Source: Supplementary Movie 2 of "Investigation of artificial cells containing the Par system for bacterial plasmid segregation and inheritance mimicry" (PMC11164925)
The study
The authors build cell-free artificial cells by enclosing purified parts of the bacterial ParMRC plasmid-partitioning system (ParM, an actin-like ATPase; ParR, an adapter protein; parC, a DNA site) in giant unilamellar vesicles (GUVs).

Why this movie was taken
It belongs to the tests of how ParM behaves in a closed lipid compartment, before ParR and parC DNA are added. No living cell is filmed. A GUV made of POPC lipid with a little fluorescent NBD-PE (green, membrane) encloses 9.6 µM ParM, labelled with the dye Cy3 (red). ATP (1 mM) is supplied outside, together with the photosensitizer Ce6; a 5 s pulse of 405 nm laser light is used to make the membrane transiently permeable so that ATP can enter. Confocal microscopy, one panel, 5 frames. The scale bar is probably 10 µm, as in the matching figure panel; the frame interval is not stated in the text and no clock is printed.

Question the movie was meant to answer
What does the ParM inside the vesicle do over time after the laser pulse, and does its shape, size or position change?

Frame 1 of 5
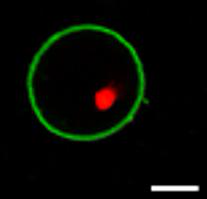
ParM is the motor of a bacterial plasmid-segregation machine. In cells, ATP-bound ParM assembles into actin-like filaments that collapse after hydrolysis unless ParR bound to parC holds their ends; the stabilised filaments lengthen and push sister plasmids apart. Here ParM is alone in a POPC vesicle, so nothing caps its filaments and there is no cargo to push. Light-activated Ce6 should oxidise lipids and briefly make the bilayer leaky, letting ATP in; in other work, Ce6 and light opened pores in vesicles that resealed afterwards [PMC8323123]. The test is whether enclosed ParM then assembles, and whether the product grows, moves or reshapes.

ParM is already concentrated in one compact, off-centre body about 4 to 5 µm across, inside a vesicle roughly 24 µm wide if the bar is 10 µm. A faint fringe trails up to 4 µm from one side, running obliquely rather than straight at the nearest membrane; it is perhaps loose filaments or out-of-focus protein. The rest of the lumen is dark, so little dispersed ParM is detectable, although display contrast could hide dilute monomer. The body could be a dense filament bundle or an aggregate; single filaments are far too thin to resolve. The NBD-PE membrane is round and continuous, with only a small outward lipid protrusion, so the compartment is intact. Without a clock, I cannot tell how long after the pulse this is, or whether ATP drove this assembly.

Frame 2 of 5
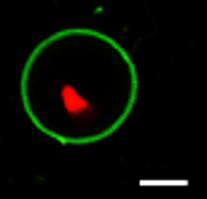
The ParM body stays one dense piece, but it has moved about 5 µm relative to the vesicle and now shows a wedge-shaped profile, roughly 6 µm along its long side instead of the earlier compact blob. Its bright area is about a quarter larger, which is only weak evidence for growth. An irregular bundle or aggregate that tumbles would present a different outline and area in one confocal slice, and bundle rearrangement by ATP-driven assembly could also reshape it.

Without ParR–parC to hold filament ends or an anchor at the membrane, directed pushing is unlikely; passive drift or Brownian motion is enough if the interval is about a minute or more. The whole vesicle may also have turned: the body, its faint ParM fringe and probably a small membrane knob have all swung around the vesicle in the same sense, by roughly 70 to 100°. Turning is not the whole story, since the body also lies about 2 µm closer to the vesicle centre. The vesicle remains round and the same size, so ParM is not visibly deforming it.

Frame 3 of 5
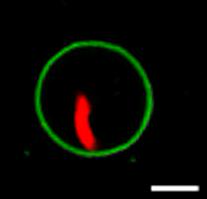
ParM now appears as one smooth, gently curved rod about 12 µm long and 3 µm wide, twice as long as the earlier wedge and with about 1.7 times its bright area. This shape favours a filament bundle over an amorphous aggregate; in other work, crowding agents make ParM filaments pair side by side [PMC12270681].

ATP-driven assembly could have lengthened it, but a rod that was tilted and has now swung into the optical section would look the same. The broad fringe beside the wedge has largely gone, which fits an out-of-focus part of the bundle coming into the section. The rod does not lie where the fringe was, however, so the bundle must also have moved or turned, and loose filaments joining it remain possible. Growth and reorientation may both contribute, and one slice cannot separate them.

One end lies within about 1 µm of the membrane while the other is free in the lumen. The bilayer does not bulge there and vesicle size is unchanged, so no pushing force is evident. The curvature could be intrinsic; with a free end, compression is unlikely to be the cause.

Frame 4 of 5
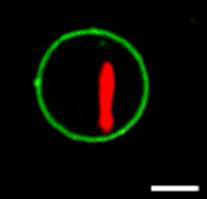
The ParM bundle now lies in the section as a nearly straight rod about 15 µm long, against roughly 12 µm along the earlier curve, with similar width and about a quarter more bright area. Uncurling alone cannot add that length, so this fits continued ATP-driven elongation, although a rod lying flatter in the section would also look longer.

The lost bend could mean that the bundle straightened as filaments were added or realigned, or that a curved rod rolled about its long axis and is now seen edge-on. Its uneven width, with a waist about 5 µm from the membrane-side end, suggests staggered or overlapping filament groups.

The middle of the rod has shifted about 6 µm relative to the vesicle, while its lower end still lies within about 1 µm of the membrane. Its tilt has not followed this shift as it would if rod and vesicle had simply turned together in the plane, so passive drift of the bundle is the likeliest reading. A loose contact at that end cannot be excluded, because no membrane mark shows whether the lipid patch beside it is the same one. The vesicle stays round and nearly the same size; at this length the bundle still fits across the lumen, so it need not press on the bilayer.

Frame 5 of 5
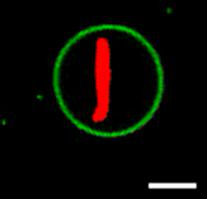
ParM now forms a rod about 18 µm long, up from about 15, with no visible shrinkage. The visible length has increased in every frame, and since the rod first appeared its width has held near 3 µm. That ordered trend is what ATP-driven elongation would give, but a rod settling step by step into the section would give it too, so without z-sections or a clock neither the growth rate nor the share due to reorientation can be known. Monomers adding to filament ends, or filaments sliding and joining end to end, could both lengthen it. The persistence of a long bundle without ParR probably reflects side-by-side packing and remaining ATP.

The end nearer the waist now hooks sideways, and a narrow neck still marks the base of the hook, consistent with a filament group splayed or offset from the main bundle. If this neck is the same waist, the added length lies on the long arm beyond it, which has gone from about 10 to 14 µm, rather than on the hooked end. Buckling against the membrane is unlikely: both ends clear it by about 2 µm. The bundle has shifted about 5 µm across the lumen, again fitting drift of an unanchored body.

The NBD-PE membrane stays round, so ParM has lengthened and moved without visibly deforming its compartment. The vesicle outline is about 4 to 5% narrower than when the rod first appeared; a section slightly off the equator would explain this, as would some lipid loss after photo-oxidation, which shrinks Ce6-treated vesicles in other work [PMC8323123].

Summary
ParM binds ATP and assembles into actin-like filaments. In bacteria, ParR–parC stabilises their ends so that they push plasmids apart; here ParM is alone in a vesicle, and Ce6 with light should let ATP in. No clock is given, so only frame order is known, and the pulse itself is not seen.

ParM is already a compact body 4 to 5 µm across in frame 1, a wedge about 6 µm long in frame 2 and a curved rod about 12 µm long in frame 3. The rod is straighter in frame 4 (about 15 µm) and about 18 µm long with a hooked end in frame 5; its width stays near 3 µm. This suggests a filament bundle that probably elongated.

The bundle also drifts by 5 to 6 µm between most frames. The membrane stays round, and its outline narrows by only about 4 to 5% from frame 3 to frame 5.

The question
The movie answers this partly. Shape and position clearly change: ParM goes from compact body to rod (frames 1–3), the rod straightens (frame 4) and then hooks (frame 5), and it shifts relative to the vesicle throughout. One end lies near the membrane in frames 3 and 4, but both are clear in frame 5, so firm anchoring is unlikely.

Visible length and bright area rise in every frame. Whether true size rises is unresolved, because single sections cannot separate growth from reorientation: a 3 µm wide rod tilted by only about 20° would show roughly 12 µm of an 18 µm length in a thin section. About 40% of the bright area is saturated in most frames, so total ParM cannot be compared either. The authors' companion movie of ParM in a lipid-coated droplet shows the same order, from a 4.5 µm body to a 13 µm rod. That repeat makes chance tilting less likely and favours growth, but it is one more chosen example and does not exclude rods that settle flat. Dependence on ATP or light is untested, with no identified pre-pulse frame and no control. No visible shrinkage or disassembly occurs.

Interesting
1. The rod looks too large for its protein. At 9.6 µM, a 24 µm vesicle holds roughly 2 µm³ of ParM, yet a 3 × 18 µm cylinder is over 100 µm³. With one subunit per 2.4 nm of filament [PMC3794156], all the ParM would make about 5,000 filaments of that length, spaced nearly 40 nm apart; packed solid, they would form a rod only about 0.4 µm thick. The bundle may be mostly water, or blur and saturation widen it, or loading was uneven. The volume mismatch does not depend on the bar length, only on the loaded concentration. Test: unsaturated z-stacks, super-resolution and calibrated Cy3 intensity.

2. The lumen is dark even in frame 1, at under 1% of the display range. If little free ParM remained, later lengthening would reflect rearrangement or tilting more than monomer addition. Confidence is low, since contrast may hide monomer. Test: measure lumen and total Cy3 before and after the pulse, and photobleach the rod to see where new subunits enter.

3. The waist (frame 4) and the neck at the base of the hook (frame 5) could mark sliding, splaying or end-to-end joining of sub-bundles. If they are the same landmark, the rod lengthened on one side of it. This is speculative. Test: fast 3D imaging with two ParM dyes, comparing ATP with a slowly hydrolysed analogue.

